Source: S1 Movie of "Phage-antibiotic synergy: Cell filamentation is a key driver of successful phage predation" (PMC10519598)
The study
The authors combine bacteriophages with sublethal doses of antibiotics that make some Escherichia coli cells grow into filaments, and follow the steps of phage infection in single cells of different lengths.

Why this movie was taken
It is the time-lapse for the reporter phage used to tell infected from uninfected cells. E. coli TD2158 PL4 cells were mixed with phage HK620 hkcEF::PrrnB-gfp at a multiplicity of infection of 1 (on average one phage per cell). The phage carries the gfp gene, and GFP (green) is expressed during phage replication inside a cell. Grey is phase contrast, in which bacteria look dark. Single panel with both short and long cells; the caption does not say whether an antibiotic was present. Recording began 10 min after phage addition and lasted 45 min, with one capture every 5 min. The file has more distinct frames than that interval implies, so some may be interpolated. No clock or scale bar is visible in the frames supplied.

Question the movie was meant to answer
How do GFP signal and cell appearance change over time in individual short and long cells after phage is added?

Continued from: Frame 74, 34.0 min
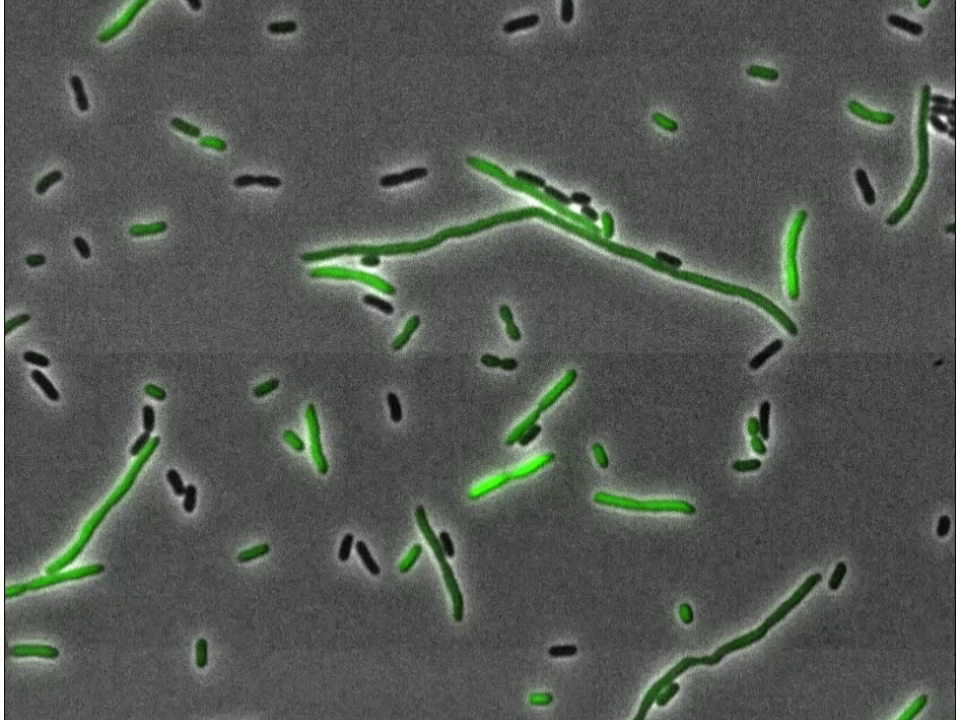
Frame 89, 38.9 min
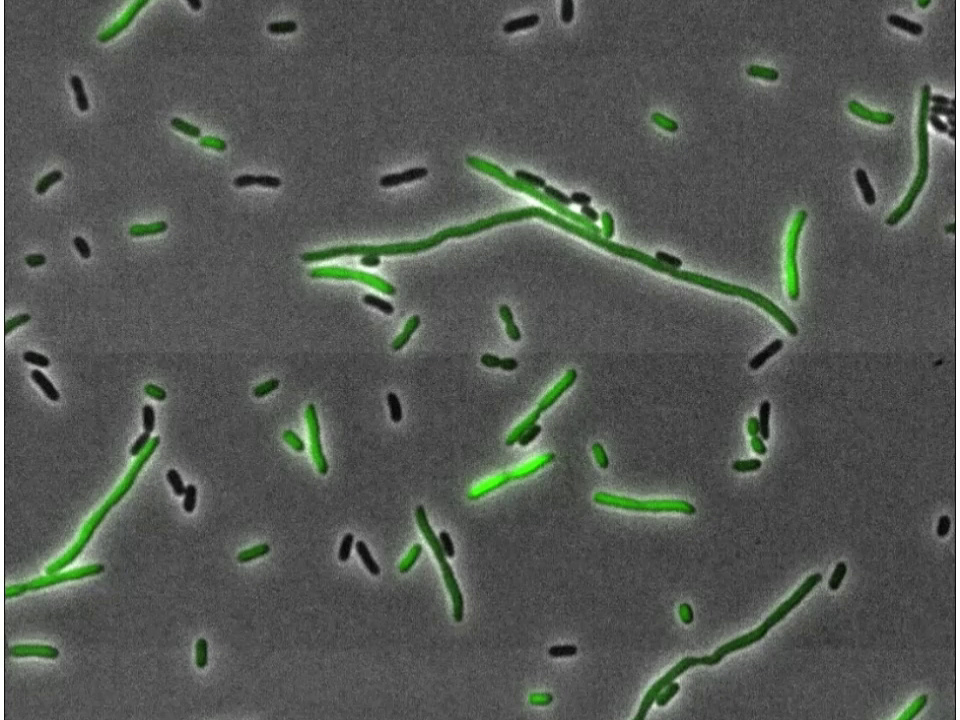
The infection shows no new step between 34.0 and 38.9 min. Cell lengths, waists, GFP levels and dense cytoplasm are all unchanged, so this is almost certainly still the sixth capture, from about 35 min after phage addition. The absence of lysis holds only up to that time, and the stillness does not show that growth or GFP synthesis has stopped.

The held picture does show that productive infection remains confined to individual cells. Several short rods lying against GFP-positive filaments are still dark, as expected if the filaments' envelopes are intact and neither GFP nor progeny phage is escaping. Those rods probably met no phage in the first round, or were infected too late to show GFP.

Two waisted short rods carry weak GFP in both lobes. Either their cytoplasm is still shared or the phage-borne reporter is present on both sides of a closing septum; this picture cannot separate the two.

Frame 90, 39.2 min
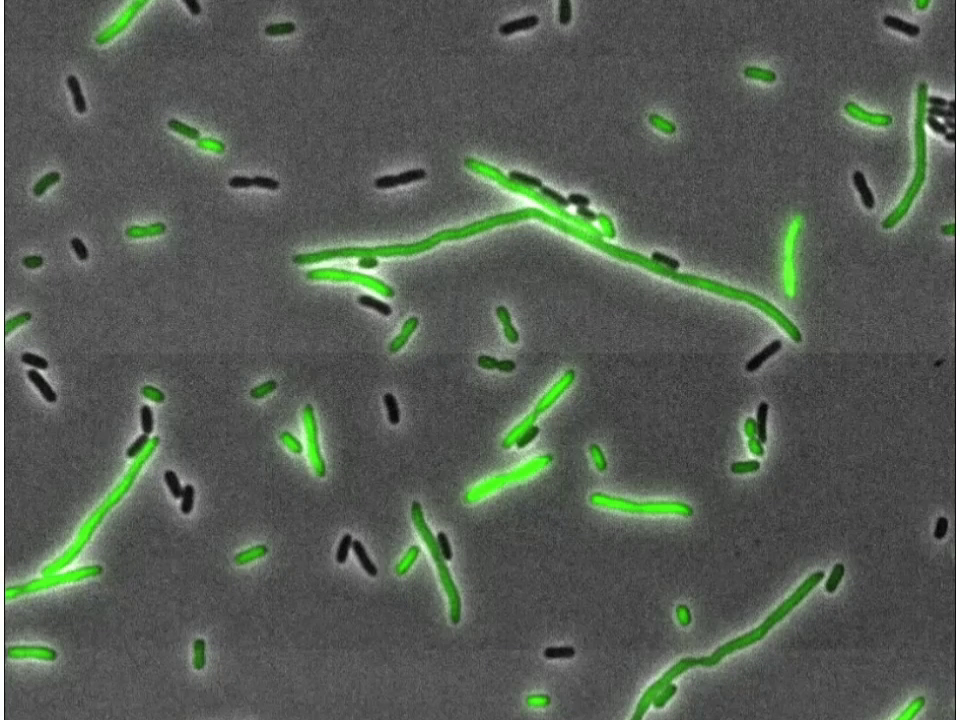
Lysis begins in one host at what is probably the seventh capture, about 40 min after phage addition. The bright filament near one end of the longest one has lost its dense cytoplasm and remains only as a pale ghost in phase contrast, although GFP still fills its outline. Its GFP has broadened by about a quarter while equally bright neighbours stay dense and narrow, so the cell was probably caught as its contents began to escape. In phage lambda, holin opens the inner membrane suddenly and leaves a less refractile, rod-shaped ghost (PMC10865782); a similar process is likely here.

Elsewhere phage gene expression intensifies. GFP rises in nearly all positive cells, including the longest filament along its whole length, consistent with continuing synthesis and maturation from multiplying *gfp* copies. The fuller look of the brightest intact filaments comes mainly from near-saturated signal, so it is not evidence of swelling.

Growth of infected hosts keeps slowing: the longest filament gains only about 3%, and GFP-positive cells a median near 2%, while dark rods still gain about 6%. That contrast points to infection diverting host resources rather than a general nutrient limit. Many dark rods remain GFP-negative.

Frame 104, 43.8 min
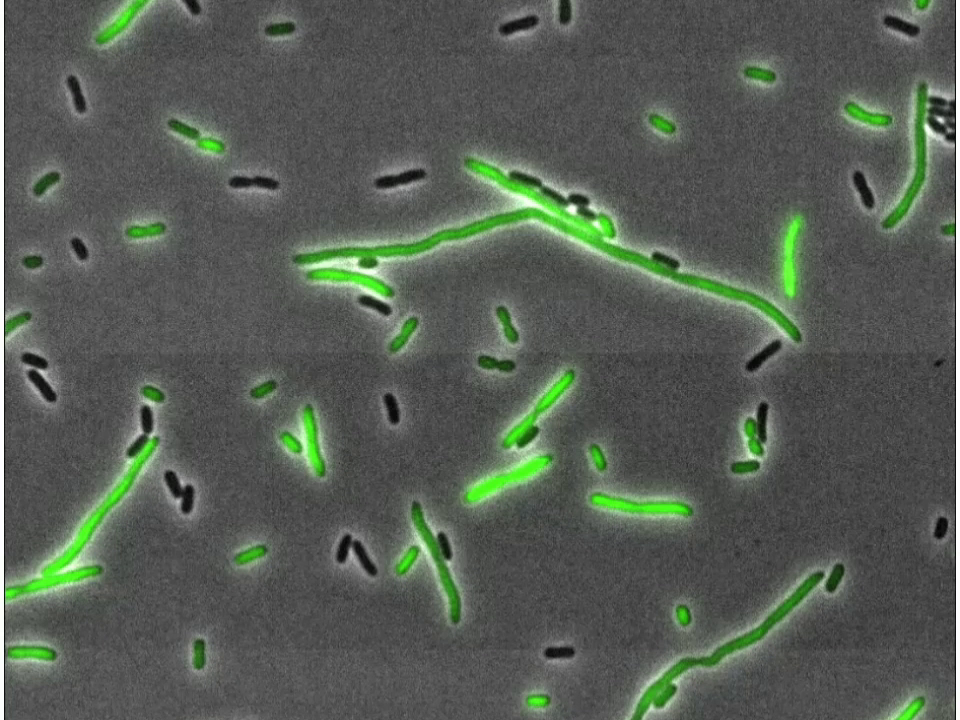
The infection shows no new step between 39.2 and 43.8 min: cell lengths, waists, GFP levels and outlines are all unchanged, so this is almost certainly still the seventh capture, from about 40 min after phage addition. One host, the bright filament near one end of the longest one, is already open: its body is pale in phase contrast beneath GFP that has not yet dispersed. All other cells are dense. Bright GFP alone therefore does not show that a cell is intact.

The held picture does give a clear outcome by cell length: every evident filament in view expresses the phage reporter, whereas roughly half of the short rods remain dark. Random encounter at about one phage per cell would produce this pattern, because a longer surface is less likely to escape adsorption. Brightness does not follow length in the same way: several mid-length filaments outshine the longest one, so probability of infection and GFP concentration are separate outcomes. Some dark rods may still carry late or lysogenic infections that GFP does not reveal.

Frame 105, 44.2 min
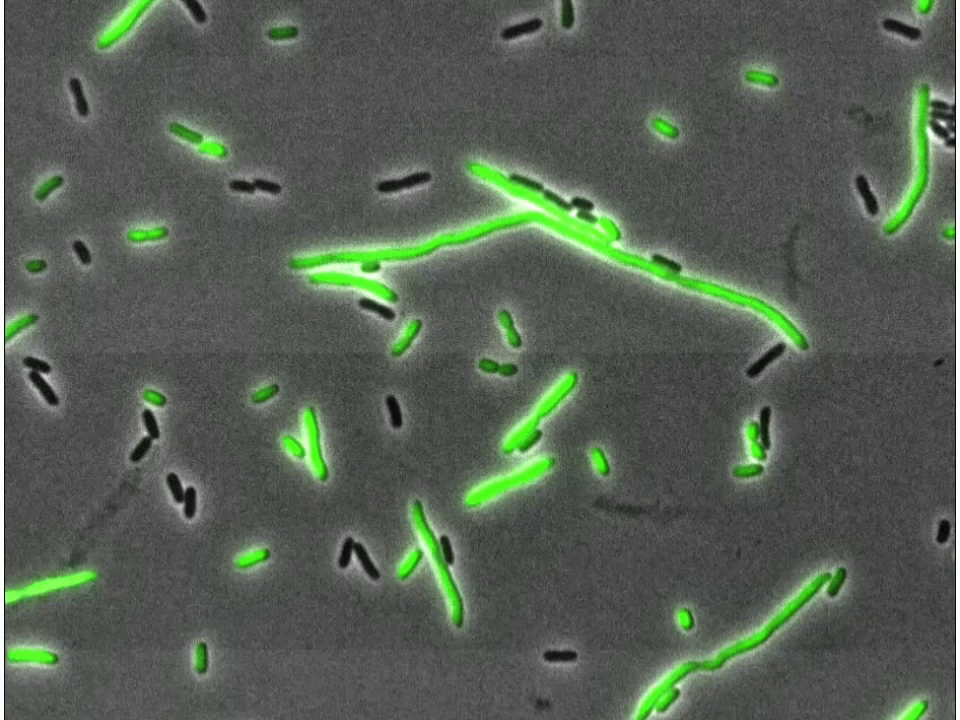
Lysis spreads: five more infected hosts open at what is probably the eighth capture, about 45 min after phage addition. The long filament on the left, another mid-length filament, a shorter curved cell and a short rod have lost both GFP and dense cytoplasm, leaving faint, broken ghosts. The filament crossing the left one's lower end is caught mid-lysis: its phase-dark body is gone, but GFP remains and has spread to nearly twice its former width. The first host to lose its density has now lost its GFP too. Density thus goes first, and soluble GFP disperses within one capture interval. In P22-like phages, holin times membrane permeabilization and endolysin then cuts the wall; progeny release is likely here but not visible.

Lysis time does not simply follow length or GFP: the longest filament and the brightest one both survive, while a short rod has burst.

The longest filament brightens strongly yet gains only about 2%, and GFP-positive cells a median near 3%, while dark rods keep lengthening by 6 to 7%. Dark rods beside the left ghost stay intact; newly released phage could now reach them.

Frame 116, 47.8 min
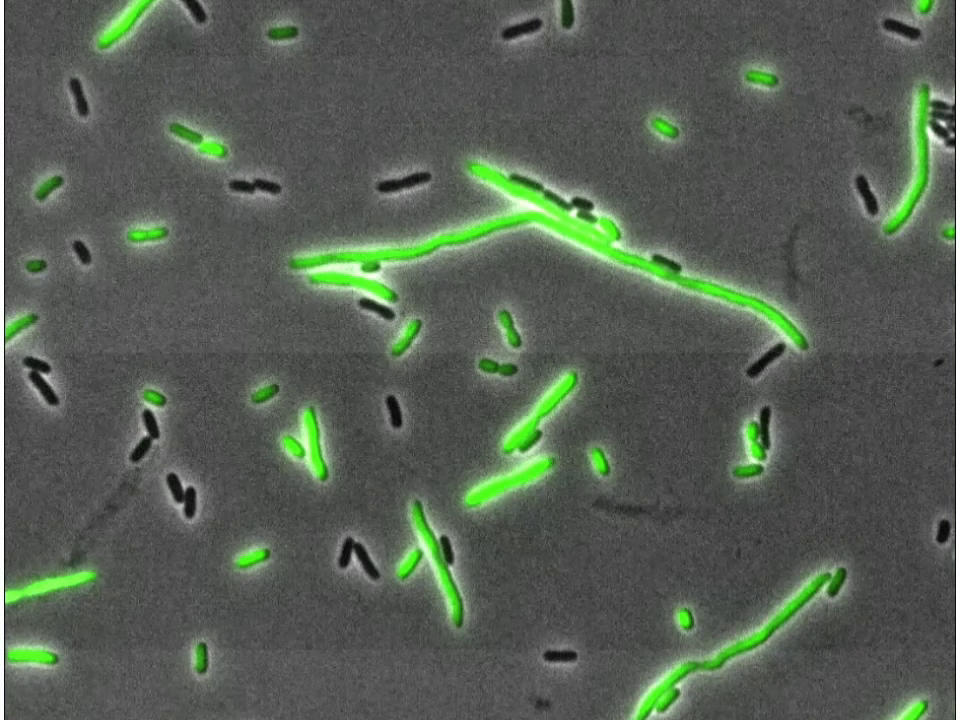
The infection shows no new step between 44.2 and 47.8 min: no further host bursts, and cell lengths, GFP levels and the existing ghosts are unchanged. This is almost certainly still the eighth capture, from about 45 min after phage addition, so the pause does not mean that lysis has stopped or that the dark rods are resisting released phage.

The held picture does show successive stages of lysis. The filament at the lower end of the left ghost has lost its dense body but is still surrounded by broadened GFP, whereas the ghosts of the left filament and the curved cell keep a faint elongated outline, probably collapsed envelope with residual contents, and no GFP. Loss of phase density is therefore the earlier readout of lysis, and loss of GFP the later one.

Most GFP-positive cells, short and long, are still dense and intact, so lysis is staggered even though GFP onset was fairly close. That probably reflects differences in phage entry time and in when holin reaches its triggering level; in phage lambda, much of the spread in lysis time arises from random events after holin is expressed (PMC3166277).

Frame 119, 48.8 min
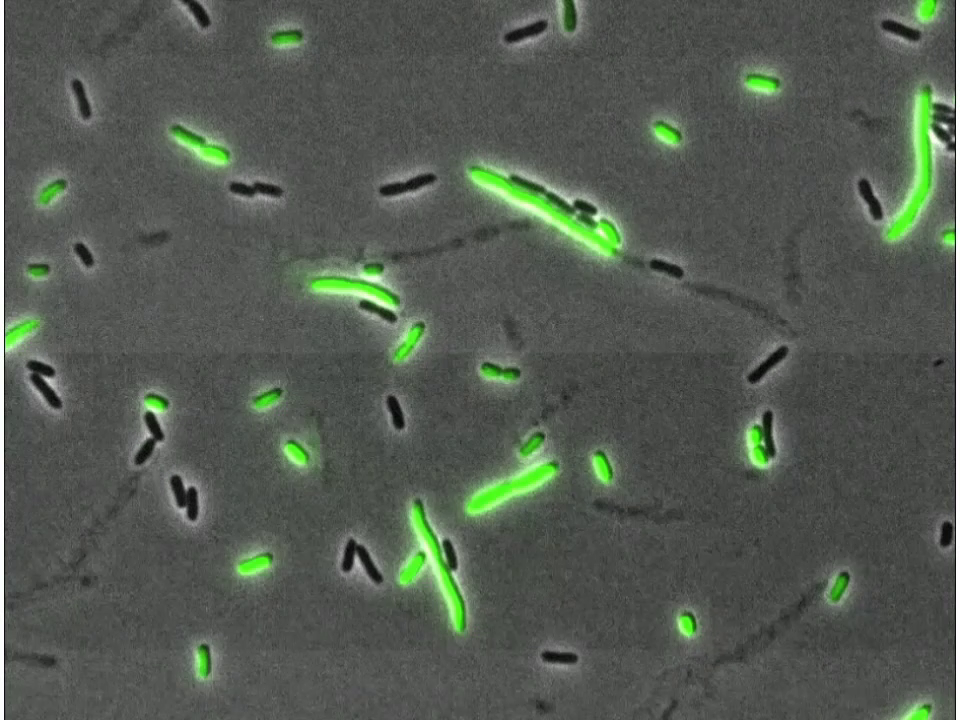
Lysis sweeps through the infected hosts at what is probably the ninth capture, about 50 min after phage addition. About ten more cells burst, including the longest filament, the long one reaching the lower edge, three other filaments and a few short rods, each leaving a faint, often beaded ghost. The filament caught mid-lysis on the left has now lost its GFP as well. The longest filament has failed along its whole length within one interval, as expected if its cytoplasm was largely continuous, so size did not protect it. A faint GFP haze at one end of its ghost lies against a very bright filament and may only be that neighbour's glow.

In this step half of the remaining filaments lyse but only a small share of GFP-positive rods, so length may now favour earlier lysis; multiple or earlier phage entry could explain this. Brightness remains a poor predictor: a dim waisted rod bursts while brighter cells survive.

Many surviving rods gain GFP, so their infections are still advancing. Dark rods beside the new ghosts remain intact and GFP-negative; any infection by released progeny would be too recent to show.

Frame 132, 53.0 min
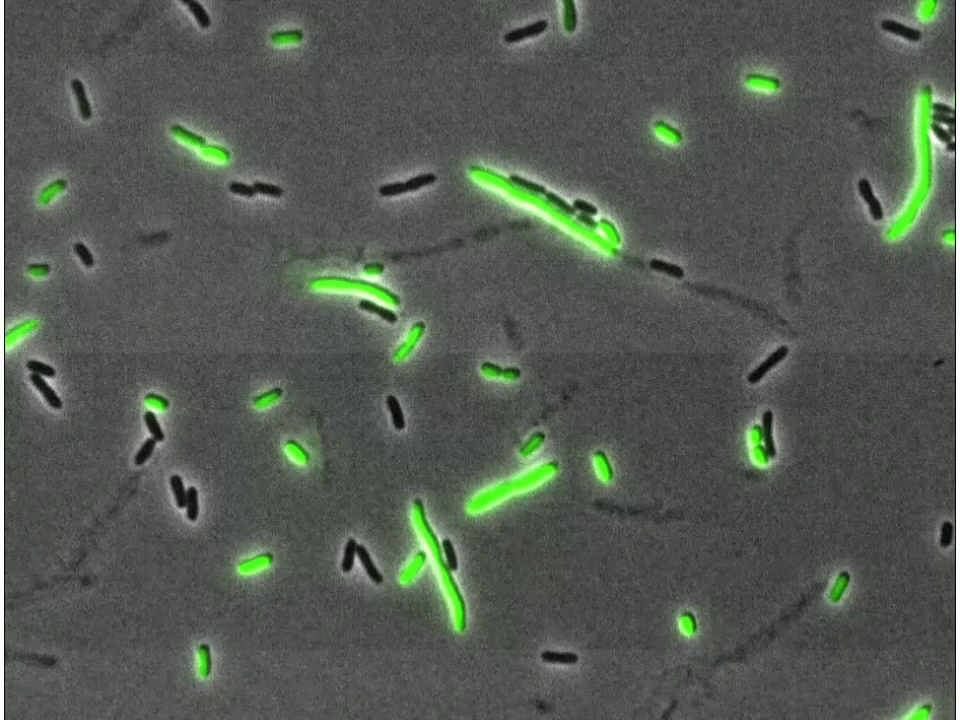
The infection shows no new step between 48.8 and 53.0 min: no further host bursts, and cell lengths, GFP levels and ghosts are unchanged. This is almost certainly still the ninth capture, from about 50 min after phage addition, so it does not show that lysis has paused or that the GFP-negative rods resist released phage.

The held picture does add a clue to lysis timing. A filament's ghost beside a bright short rod lies in a GFP cloud that spreads well beyond its outline, whereas most other ghosts have none. Soluble GFP should disperse quickly once the envelope opens, so this host probably burst shortly before the exposure. The haze at one end of the longest filament's ghost is less telling, because it lies only beside a very bright neighbour.

The surviving filaments, all strongly GFP-positive, remain dense and intact, probably because holin has not yet triggered in them. The GFP-negative rods also keep smooth, dense bodies, even beside ghosts, so there is no sign that neighbours' lysis directly damages them.

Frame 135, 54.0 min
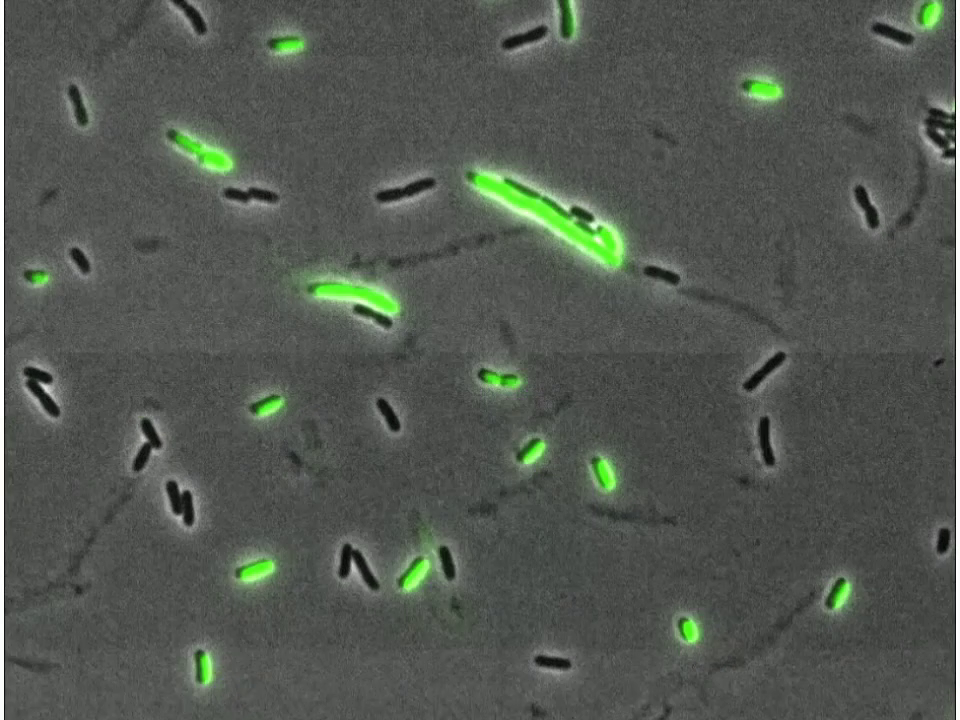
Lysis spreads into the short cells at what is probably the tenth capture, about 55 min after phage addition. Three of the remaining filaments burst, including the brightest one, which had outlasted every earlier round of lysis. About ten GFP-positive short rods also lose GFP and phase density, leaving small, faint ghosts. With rods now lysing in numbers, length seems to affect when lysis comes more than whether it happens; later phage entry or later holin triggering could delay the rods. One filament's ghost lies in a GFP haze, so that cell probably opened just before exposure, while the cloud around the ghost that had one at the previous capture has faded. The haze at the longest filament's ghost has not, so it was probably glow from its bright neighbour.

Two full filaments in view stay dense and strongly positive, and several surviving rods brighten, so infection is still advancing in them. The dark end now apparent in some rods is probably channel misalignment.

GFP-negative rods beside new ghosts remain intact and still gain 4 to 5% in length, while surviving GFP-positive cells have almost stopped growing. GFP first took about 20 min to appear, so a second round starting with the first lysis, near 40 min, would not yet show.

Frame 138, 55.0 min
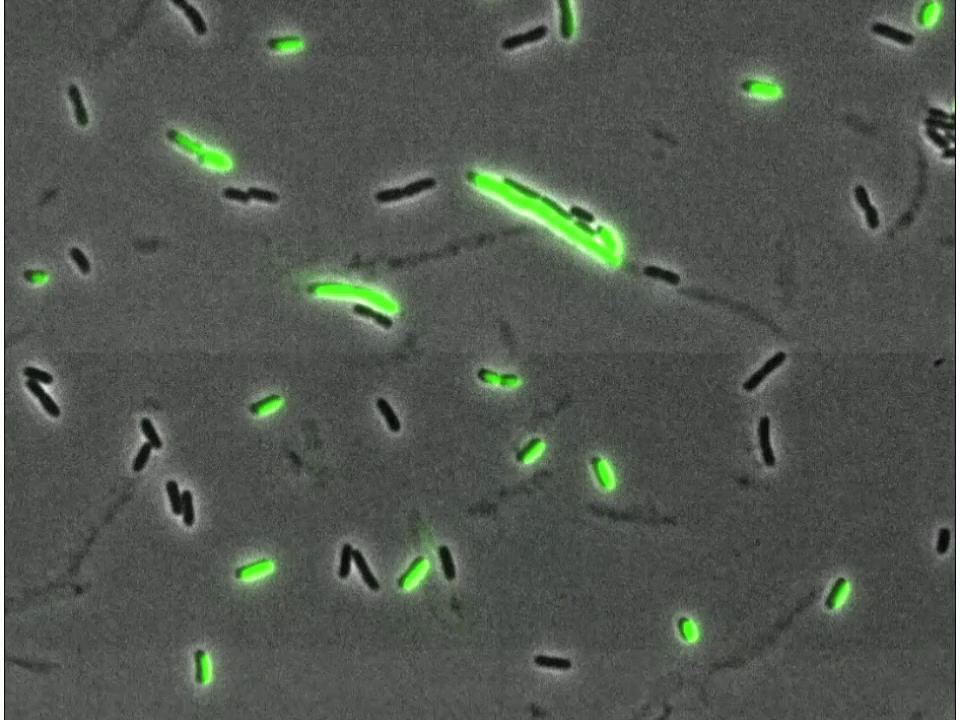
The infection shows no new step between 54.0 and 55.0 min: no further host bursts, and cell lengths, GFP levels and ghosts are unchanged. This is almost certainly still the tenth capture, from about 55 min after phage addition.

The final picture shows how lysis reshapes the population. Most intact cells are now GFP-negative short rods, because many productively infected hosts, including most filaments, have become ghosts without GFP. Counting only glowing cells here would therefore underestimate infection, especially among filaments; each cell must be followed from GFP onset to loss of its dense cytoplasm.

What looks like one bright, waisted cell at upper left is two separate rods that had a gap between them at 10 min and have since grown into contact. Their unequal GFP is therefore the expected result of independent infections, differing in phage arrival time or number. The recording ends before the remaining positive hosts lyse and before any second round could show, so the fate of the GFP-negative rods stays open.

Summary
HK620 turns *E. coli* into a phage factory. Phage DNA enters, host machinery expresses it along with *gfp*, and in P22-like phages holin and endolysin then open the envelope. Held exposures mean that ten captures, 5 min apart, carry the information.

From 10 to about 20 min, short rods and filaments grew with dense cytoplasm, gaining about 6% per capture. GFP first appeared at about 20 min, weakly in mid-length filaments and as fainter traces in a few rods, then in most mid-length filaments by about 25 min. By about 30 min every filament carried at least faint GFP, including the longest, but many rods had none. GFP then rose as infected cells slowed their growth. At 40 min roughly half of the short rods were still dark.

Lysis began in one filament at about 40 min, where phase density was lost while GFP still filled and spread beyond the body. It took five more cells by 45 min, the longest filament by 50 min and many rods by 55 min, leaving faint ghosts without GFP. GFP-negative rods remained intact and kept lengthening. Progeny release was not directly visible.

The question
The movie clearly answers what happens in single cells: GFP appears and rises within a dense, intact cell, then the cell loses its phase density and, within one capture interval, its GFP. The 10.0 and 23.5 min frames show the dark phase and first signal, 34.0 the rise, 39.2 the first lysis, 44.2 its spread, and 55.0 the ghosts. Both lengths follow this sequence.

It answers the length comparison only partly. Filaments were more often positive and tended to lyse earlier: 12 of 14 had lysed by 55 min, against about half of the GFP-positive rods. Brightness did not simply track length, and two filaments outlasted many rods. There are few filaments, one field, 5 min sampling, saturating GFP late on and no uninfected control, and antibiotic exposure is unstated. Phage number per cell, burst size and the fate of GFP-negative rods remain unknown.

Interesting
1. Growth slows in GFP-positive cells before lysis. Their median gain fell from about 6% to about 2% per capture by 40 min, while dark rods in the same field kept gaining about 6%; the longest filament fell from 6% to 2%. Phage takeover of host resources is probable (moderate to high confidence), and a general nutrient limit is unlikely. Test by measuring single-cell elongation and fluorescent D-amino acid incorporation, with mock-infected controls.

2. Lysis time is poorly predicted by GFP: the brightest filament survived three rounds of lysis that took dimmer cells, and GFP level at 35 min had little relation to lysis time within filaments or within rods. Holin triggering may be uncoupled from reporter level (moderate confidence); in phage lambda much of the spread in lysis time arises from random events after holin is expressed (PMC3166277). Test with faster imaging, a membrane-potential dye and holin mutants.

3. GFP onset is staggered, and some cells escape: the rod at the tip of the long lower filament was dark at 29.1 min, barely positive at 34.0, weak at 44.2 and bright at 55.0, while the tight cluster of rods never turned clearly positive. Late adsorption could explain the first, and chance, shielding, altered O-antigen or lysogeny the second (low confidence). Test with labelled phage, O-antigen staining, longer imaging and a lysogeny reporter.

